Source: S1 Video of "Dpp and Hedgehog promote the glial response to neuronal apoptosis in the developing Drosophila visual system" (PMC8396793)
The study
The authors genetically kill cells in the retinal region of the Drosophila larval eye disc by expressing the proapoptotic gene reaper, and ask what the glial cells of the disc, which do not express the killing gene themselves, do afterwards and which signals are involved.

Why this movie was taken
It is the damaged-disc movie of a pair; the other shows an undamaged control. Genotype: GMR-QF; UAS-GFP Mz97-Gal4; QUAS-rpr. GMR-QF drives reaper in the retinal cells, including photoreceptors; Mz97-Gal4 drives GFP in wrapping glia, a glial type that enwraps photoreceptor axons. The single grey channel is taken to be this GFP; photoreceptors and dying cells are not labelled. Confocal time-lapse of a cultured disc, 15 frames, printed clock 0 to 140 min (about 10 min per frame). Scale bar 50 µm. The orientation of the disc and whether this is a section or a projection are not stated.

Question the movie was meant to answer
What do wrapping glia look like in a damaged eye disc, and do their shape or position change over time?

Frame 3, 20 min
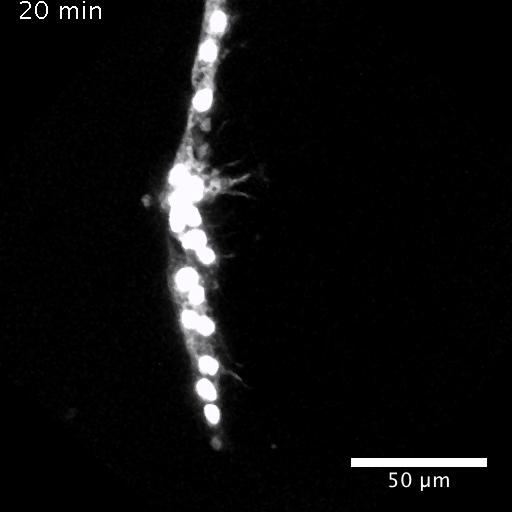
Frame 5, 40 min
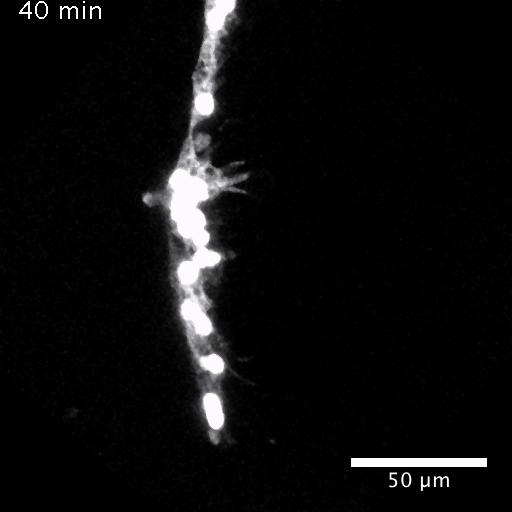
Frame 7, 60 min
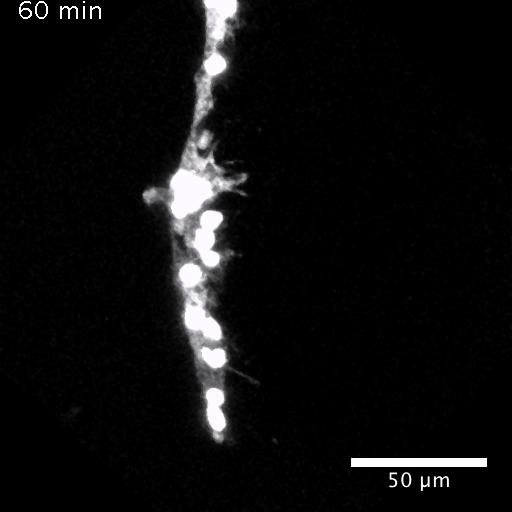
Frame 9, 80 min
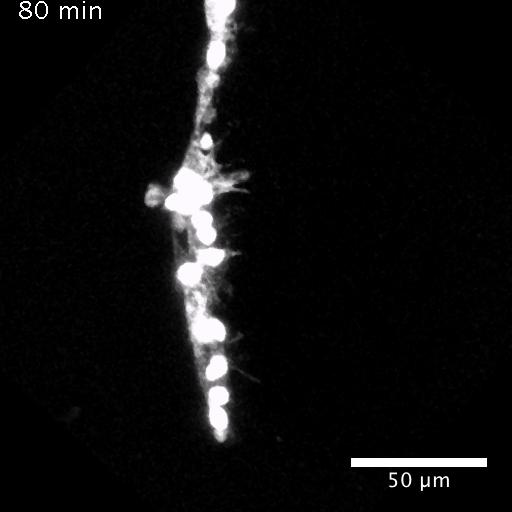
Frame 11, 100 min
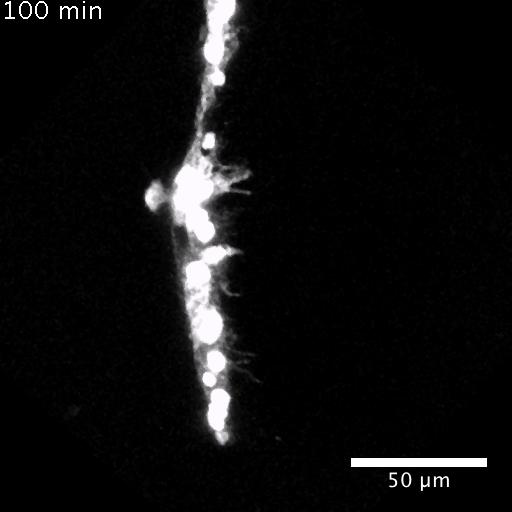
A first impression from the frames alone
A stalked knob becomes a sheet that spreads parallel to the file at a nearly constant distance from it. Seen: a spot at 10 min becomes a knob on a stalk. From about 90 min it turns angular and extends both ways along the file, to about 29 µm with faint ends by 140 min. A dark slit separates it from the file, and its far edge moves outward little. Inference: the membrane reached a surface it does not cross and switched from elongating to spreading along it. That surface could be basement membrane, other glia such as carpet or surface glia, or the optic-stalk entrance. The sheet could instead be a truncated attempt to rebuild the stalk-directed bundle seen in the control. It could also be a pre-existing sheet entering focus or passing detection as GFP rises.

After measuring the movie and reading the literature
Glial knob widens behind a fixed outer tip
In one damaged fly eye disc, a small glial knob on the side facing away from the damage kept its outer tip in place while it brightened and widened into a tent over two hours, perhaps where the optic stalk leaves the disc, but why it did so could not be tested.

Wrapping glia normally send processes along photoreceptor axons through the optic stalk. The source paper did not observe these in damaged discs, and reports new processes towards the damage. This finding concerns the opposite side of the glial file, in one structure in one movie.

What could not be tested comes first. There is no z-stack, and basement membrane, axons and other glia are unlabelled. A barrier, and the cause of widening, therefore remain guesses. The two comparable movies also do not repeat the sequence (0 of 2): the control's knob fluctuates between about 10 and 13 µm and its tip moves 3.7 µm; the tent in the JNK-blocked disc shrinks from about 11 to 8 µm.

What is seen is nevertheless real. A spot appears at 10 min, becomes a bridged knob and widens into a tent. Extent along the file grows from about 4 to 16 µm at a fixed threshold and from 5 to 13 µm at half of its own peak; about 28 µm requires faint arms. On the lower arm's path signal rises six-fold from 100 to 140 min, against 8% in reference tissue.

The first reader's geometry is partly wrong. The tip is at its final position when first seen and stays within 1.5 µm, while the file recedes 2.6-5 µm. The distance thus increases. Widening starts around 30 min, not after a switch at 90 min, and the outer edge slopes back to the file.

The likely site, by inference, is the stalk base. The control's glial bundle ends in a knob on that side, fixed damaged discs place wrapping glia there, and an all-glia image of a damaged disc shows a dark line between the file and the stalk base that resembles the slit. That same static anatomy strengthens the main rival: an existing sheet may have entered the imaged depth. The outer edge is equally sharp throughout and the arm advances steadily, which argues for growth; yet other parts of the tissue lose sharpness, and a moving thin section could give the same picture. Passive tethering may add to it, but the bridge brightens instead of thinning.

The paper does not report the structure; Fig 10J crops most of it away. The nearest known result is stalling of axons and wrapping-glia membrane at the stalk exit after integrin knockdown. What remains new is only the time course of one knob, of low interest until more discs are imaged in depth.

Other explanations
1) A sheet or stalk-base cell already present enters the imaged depth (about 40%, the main rival). For: fixed damaged discs already show such cells and a slit; the file shifts 2.6-5 µm; sharpness of the lower right falls by about half (0.69 -> 0.36). Against: constant edge sharpness, steady arm advance, right-hand prongs stay sharp from frame 8. A thin optical section sliding through an object would also keep sharp edges, so this is not excluded. 2) Passive tethering as the file withdraws (contributing, about 25%). For: fixed tip, receding file. Against: bridge brightens instead of thinning. 3) Rising GFP crossing threshold (under 5%): rejected by local-peak and scaled measures. 4) First reader's sequence of reaching, then deflection by a surface (about 10%): no outward advance after 10 min and no switch at 90 min; a reach within the first 10 min is unsampled. 5) Aborted rebuilding of the stalk bundle (about 10%): site fits; axons unlabelled. The percentages overlap because these are not exclusive.

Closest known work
Nearest: PMC8722191 (opened passages): integrin knockdown in photoreceptors makes axons and wrapping-glia membrane reach the posterior disc and stall before or in the stalk. Same glia and, probably, same site; differs in cause, and the passages read describe no time course of a widening tent. PMC8396793 (source, opened): same movie; loss of stalk processes, no knob. PMC6107658 (opened passages): live normal wrapping-glia extension towards the stalk; no damage. PMC5042436 (opened passages): cultured-disc imaging of glia; nuclei move along axons; no such spreading in passages read. PMC5360344 (opened passages): glial overmigration forwards after dMyc loss; opposite side. PMC7595039: search result only. Left as new: only the time course of one knob with a fixed tip in one damaged disc.

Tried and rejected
Threshold/gain artefact rejected. No duplicate frames (differences 3.0-3.8); registration shifts were <=0.1 px, but printed overlays bias that to zero, so tip and file edges were used. Speck too noisy as a drift reference. Area measure and frame 1 lengths in a check discarded: they measure the file. Elongation-then-switch at 90 min not supported. My first draft's claim that both comparison movies share a fixed tip was withdrawn: S2's tip moves 3.7 µm and S5's tent shrinks. Bridge-thinning test came out against pure tethering. Edge-sharpness test does not settle focus.

